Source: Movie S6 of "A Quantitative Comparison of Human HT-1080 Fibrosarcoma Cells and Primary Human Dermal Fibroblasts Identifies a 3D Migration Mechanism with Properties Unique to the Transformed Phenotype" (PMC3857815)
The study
The authors compare migration, shape and adhesion of human HT-1080 fibrosarcoma cells (a tumour line) and primary human dermal fibroblasts. For 3D work, cells are embedded in a transparent synthetic hydrogel made of poly(ethylene glycol) (PEG), crosslinked by a peptide that matrix metalloproteinases can cut and carrying RGD peptide for cell adhesion.

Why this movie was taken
It is a close-up, at short time intervals, of a single HT-1080 cell in the hydrogel, for looking at shape changes and movement in detail. No inhibitor treatment is mentioned. The gel is 40 mg/mL 8-arm PEG-norbornene (20,000 MW), 50% MMP-degradable crosslinking, 500 µM CRGDS. One greyscale panel, apparently transmitted light (the caption does not name the imaging mode), with no fluorescent marker mentioned. One frame every 60 s, 52 frames; the printed clock (min:s) runs from 00:00 to 51:00. Scale bar (top left) 25 µm. The frame is very small (92 by 59 pixels), so fine detail is limited.

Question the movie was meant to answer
How does the outline of the cell, including its front, change over time, and how do these changes relate in time to any movement of the cell body and rear?

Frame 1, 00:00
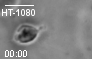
A single HT-1080 fibrosarcoma cell sits enclosed in a PEG network whose mesh, in gels of this type, is nanometres wide, far too small for a cell to squeeze through intact. To advance, the cell must open space, probably with membrane-bound and secreted matrix metalloproteinases that cut the crosslinking peptide, while its integrins grip the RGD. Actin polymerisation or myosin-driven cortical pressure can push the membrane outward, as a thin protrusion or a rounded bleb, and actomyosin contraction can then draw the bulky body and nucleus forward. One-minute sampling should show whether front, body and rear move together or in turn.

At the start the cell is already asymmetric. Its body is compact and ovoid, about 20 µm long, suggesting a contracted cortex or confinement by the gel. From one end it extends a single short process, roughly 7 µm long, with a narrow neck and a faint, rounded tip, which could be a bleb or a small pseudopod that has entered a locally opened gap. The opposite end carries a paler, shallow lobe beside the dense cytoplasm, perhaps a bleb or a trailing edge. The process is the candidate front, but one frame cannot show whether it is growing or retracting, or which way the cell will travel.

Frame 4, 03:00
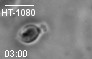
The cell's body is moving toward the process, which makes that end the working front. Over three minutes the body's leading side advances about 2–3 µm and the rear follows by a similar distance, while the tip stays nearly in place until it spreads at 03:00. The narrow neck therefore shortens mainly because the body closes on the tip. This fits an RGD-anchored tip with actomyosin pulling or squeezing the body forward, though neither adhesion nor force is visible.

The front itself keeps remodelling: its head swells by 01:00, becomes compact at 02:00, then broadens sideways into an irregular, lobed end about 5 µm or more across. Such minute-scale changes could reflect blebbing, actin-driven ruffling, or both. Behind the dense cytoplasm, a pale, tapered rear is being drawn along, so the lobe noted earlier is more likely the trailing edge. A smooth oval inside the body may be the nucleus, with dense cytoplasm gathered ahead of it at the base of the neck.

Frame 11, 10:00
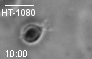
The cell alternates between holding still and shifting forward. From 03:00 to 06:00 the body hardly moves while the front's broad end condenses into a small wedge and narrows. From 06:00 the rear pulls in steadily, by about 2 µm at 08:00 and 3 µm at 10:00, while the body's leading side edges forward a little less than 2 µm. The rear gains more than the front, so the body becomes shorter and rounder, and its dense contents gather centrally. Actomyosin contraction and rear release probably drive this step, though no force or adhesion is visible. A faint thread behind the rear may be a retraction fibre or a mark left in the gel.

The front then forks: two thin branches are visible by 09:00, and by 10:00 the lower reaches about 5 µm beyond the earlier tip. Such slender, diverging branches favour actin-based pseudopods over blebs here, perhaps probing for RGD and opening the mesh by local proteolysis. The fork forms while the body is still creeping forward, so retraction and new protrusion overlap, but the bulk of the cell has not entered either branch.

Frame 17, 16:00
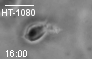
The cell comes to favour one of its two branches, probably because traction and membrane supply suit the better-anchored arm. The lower branch fills out into a rounded head by 11:00, then lengthens in steps. By 16:00 its tip is about 5–6 µm farther out and its end is broad and ragged. The upper branch does not simply give way: it first lengthens by about 3 µm into a straight thread, persists to 14:00 beside the growing lower arm, and only then shortens and fades, as an unsupported pseudopod might. The thread looks like a bundled-actin protrusion. The ragged lower arm is less clear: HT-1080 fronts that bleb in this kind of gel have a similar lobed, granular outline, so actin-driven growth and pressure-driven swelling both remain possible.

The body follows during this growth: the rear creeps forward about 3 µm and the leading side about 2 µm over six minutes, more smoothly than the tip. The body changes from nearly round to a narrower teardrop with a pointed rear, and dense contents extend toward the neck. This suggests that traction from the front is drawing the cell along against a rear that drags, with squeezing by the gel possibly contributing.

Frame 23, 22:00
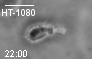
The cell now moves its contents into the arm it has chosen: the front leads, the cytoplasm follows, and the rear shifts last. From 16:00 to 20:00 the body and rear barely move while the ragged front reorganises, its lobes merging into a smoother, more compact process. At 21:00 dense material appears at the base of this process, ahead of the old body margin, and by 22:00 a dense strand joins it to the body. The dense cytoplasm's leading edge is then about 8 µm farther forward.

The body narrows as the neck fills, and the rear moves up about 1 µm, mostly in the last two minutes. This fits contraction driving cytoplasm into a newly widened passage, although thickening of the neck could also darken it. The tip gains about 4 µm overall and ends blunt and smooth, so internal pressure may now be assisting actin-driven protrusion. The main dense mass stays behind; it may contain the nucleus, but no nuclear outline can be made out. The losing branch persists as a short, nearly stationary spur, perhaps still anchored to the gel.

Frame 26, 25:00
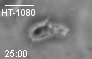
The rear now catches up: the cell is in the retraction part of its cycle, while the front keeps advancing. The rear moves about 3 µm in three minutes, fastest between 23:00 and 24:00, and the main dense mass shifts with it. The dense material in the neck barely advances and pales, so the body shortens and its rear becomes blunter. Rear detachment with actomyosin contraction probably explains this. A thin thread appears at a rear corner, but it reaches beyond the cell's earlier outline, so it may be a fine protrusion or a previously unseen tether rather than a fresh retraction fibre.

The tip gains roughly 1 µm each minute, about 3 µm in all, without pausing as the rear moves. Protrusion and rear retraction therefore run together here. Its blunt end broadens and becomes angular; cytoplasm squeezed forward by the contracting rear, actin polymerisation, or both could push it. The side spur, which I had called nearly stationary, regrows by about 5 µm into a thin spike, so the cell's commitment to one arm is not exclusive.

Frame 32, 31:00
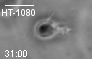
The front stalls while the rear lets go, so the cell shortens and rounds up instead of extending. Until 28:00 the rear stays put, held at a corner from which the thin thread still runs. The rear then creeps at 29:00 and moves about 4 µm by 31:00, as the thread fades and the angular corners smooth out. That timing favours a tether that gave way, with actomyosin contraction pulling in the released rear, though neither adhesion nor force is visible.

Meanwhile the tip gains only about 1 µm. The broad front is pinched off at a narrow neck by 27:00, then thins into a ragged, lobed process. The dense cytoplasm leaves the neck and gathers in a nearly spherical body, so the earlier filling of the arm was not sustained. The front has probably lost volume to the body while its end stays anchored. The side spur lengthens by about 6 µm into a straight, needle-like spike, more like an actin-bundled protrusion than a bleb, and may be probing a second direction.

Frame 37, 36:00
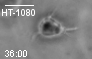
The cell's front starts extending again while the rear and body are still moving up, so protrusion and body advance run together. The tip, nearly stalled before, sends out a straight, slender spike that advances about 6 µm by 33:00, then stops lengthening but thickens. Its shape suggests bundled actin rather than a bleb. The rear, already moving when the spike appears, gains a further 4 µm, more than half of it by 33:00 and the rest more slowly. The body's leading margin moves a similar distance, absorbing the lobed base of the front until the spike rises almost directly from the body.

The early advance is therefore probably the end of the rear's release and contraction, not a pull by the new spike; the spike could help with the later part if it is anchored, which is not visible. The body also becomes angular, peaking at the foot of the side spike, and its dense contents shift partly that way, so this spike may bear tension too.

A new fine thread trails from the rear corner. By 36:00 it ends about where that corner lay until 28:00, so it runs through space the cell has just vacated. This fits a retraction fibre or a fine process in the cell's own track. It does not stop the rear's advance. A dark patch near the front comes and goes, so it is not clear evidence of cytoplasmic flow.

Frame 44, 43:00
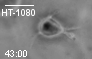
The cell pauses its body and rebuilds its front: the body and rear shift by less than about 1 µm in seven minutes, while a second arm grows beside the leading spike. This arm starts as a faint thread at 36:00, swells into a lobed end by 38:00–39:00, and by 43:00 reaches about 11 µm from the body with a broad, ragged head. The older spike gains perhaps 2–3 µm but thins and fades, most strongly near its base, so membrane and actin may be shifting to the new arm, as in the earlier fork. Blebbing, actin-driven protrusion or a mixture could form such a lobed head, and one-minute sampling cannot separate them.

The body is drawn to a sharper point where the two arms meet, suggesting tension there, without net advance. The side spike dims and shortens above a persistent angular base. The rear thread lengthens by roughly 6 µm while the rear stands still, and a slight swelling travels outward along it until 40:00, after which the thread thins. Outward growth from a stationary rear makes a simple retraction fibre less likely than an active process or cytoplasm refilling an existing strand. It runs along the line of the rear tether seen at 24:00–28:00, so that strand may never have been lost completely, and it may also anchor the rear.

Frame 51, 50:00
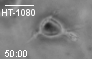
The cell now builds a substantial process from its rear while its body stays nearly in place, so protrusion is no longer confined to the working front. From 44:00 a second thread diverges from the old one at the rear corner, and the old thread fades by 48:00. The new process carries a swelling partway along it, which becomes a wedge at 49:00 and narrows again by 50:00, while its thin end continues outward to make a tapered arm about 14 µm long. Such a brief swelling suggests cytoplasm or a bleb-like bulge entering the arm; the growing thin end argues against a simple retraction fibre and fits actin-driven protrusion. The arm runs back through gel that the cell itself occupied earlier, so it may be re-entering an already opened track, with little new proteolysis needed.

At the front, the ragged head keeps remodelling: its tip pushes out by 2–3 µm at 45:00 and again at 49:00, and each time draws most of the way back within a minute, for a net gain of only about 1–2 µm. Such reversals fit blebbing or ruffling without lasting anchorage. The base of the older spike fades, but a thicker stretch farther out remains, and the side spike fades further. The body rounds slightly, and its rear margin draws in by about 1 µm late on. Opposing arms may now balance traction and hold the body between them, though the cell could instead be starting to repolarise; neither force nor a reversal is visible.

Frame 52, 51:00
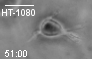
The cell renews its push at the original front, which weakens the idea that it is repolarising toward the rear. In one minute the broad, ragged head stretches into a longer, narrower arm made of roughly parallel strands, and its tip gains about 4 µm. About half of this recovers ground lost in the previous minute, so the new reach beyond the earlier farthest point is nearer 2 µm and may not last. The streaked, tapering form suggests bundled actin, though a collapsing, lobed head could also look streaked at this resolution. The older spike beside it is still faint at its base; the thicker stretch farther out that remained through the preceding minutes now sits slightly farther out, so the spike was never fully lost.

The body's leading corner draws out into a smoother taper toward the arm, as traction would produce, but the rear margin barely moves. The rear process keeps about the same length and may be acting as an anchor. The movie therefore ends with the front extended and the body not yet following, much as the front led before the cytoplasm and rear moved at 21:00–25:00; whether the rear will release is unknown.

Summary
An HT-1080 cell crosses a PEG network whose mesh is probably nanometres wide, as modelled for similar gels (PMC7611660), so it must open space while gripping RGD. Protease, adhesion and force are not visible here, but in the study's companion movies HT-1080 cells in such gels stay almost in place with an MMP inhibitor or with blebbistatin while controls move, so MMP cleavage and myosin contraction are probably needed. The cell extends thin or ragged processes, favours one, and brings up a compact body. One short process (00:00) forks by 10:00; the lower branch becomes a ragged arm by 16:00. Cytoplasm enters it at 21:00–22:00, and the rear retracts at 22:00–25:00. A second retraction starts at 29:00, rounds up the body by 31:00 and continues to 36:00, while a leading spike extends by 33:00. The body then nearly stops while a second front arm and a rear process grow. At 51:00 the front extends again. Overall, the body and rear advance about 22 µm, almost all before 36:00. Whether the ragged front is blebbing, actin-driven or both cannot be settled at one frame per minute.

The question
The movie answers this clearly for outline and partly for timing. The front changes almost every minute, forking, spreading, narrowing, and losing and replacing branches, while the body shifts between teardrop, sphere and angular shapes. Body and rear move in slower, uneven steps. The clearest front-first sequence is at 16:00–25:00: the arm remodels and lengthens, cytoplasm enters it, then the rear retracts, though the tip keeps advancing meanwhile. Elsewhere the phases overlap. The rear creeps up while the fork forms and grows (06:00–16:00), moves while the front stalls (29:00–31:00), and is already moving when the spike appears (31:00–33:00). Protrusion at 36:00–51:00 brings little body movement. Front extension and rear retraction are thus only loosely coupled, and one cell cannot show that either causes the other.

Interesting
1. The side spike begins at the body's front (16:00) but lies on its flank by 43:00. Its base shifts about 4 µm along the cell's path, and about 5 µm sideways, while the rear advances about 13 µm, so the body largely passes it. It may be a loose gel anchor. Confidence: moderate on the geometry, low on anchoring. Test: label paxillin and embedded beads, then cut the spike by laser.

2. The rear strands follow old ground. The thread that grows at 36:00–43:00 lies along the line of the tether seen at 24:00–28:00, and the 14 µm arm of 44:00–50:00 runs through gel the cell had occupied. They could be refilled tethers, anchors or attempted repolarisation along an open track. Confidence: high on growth and path, low on purpose. Test: image LifeAct and a membrane label in a gel with a fluorogenic crosslinker for several hours.

3. The front looks much like HT-1080 fronts described as blebbing in this type of gel, and its late head advances and withdraws by 2–3 µm within minutes. Confidence: high on the reversals, low on mechanism. Test: image LifeAct and a membrane marker every few seconds, since a new bleb starts without actin filaments (PMC3989058), and add blebbistatin.

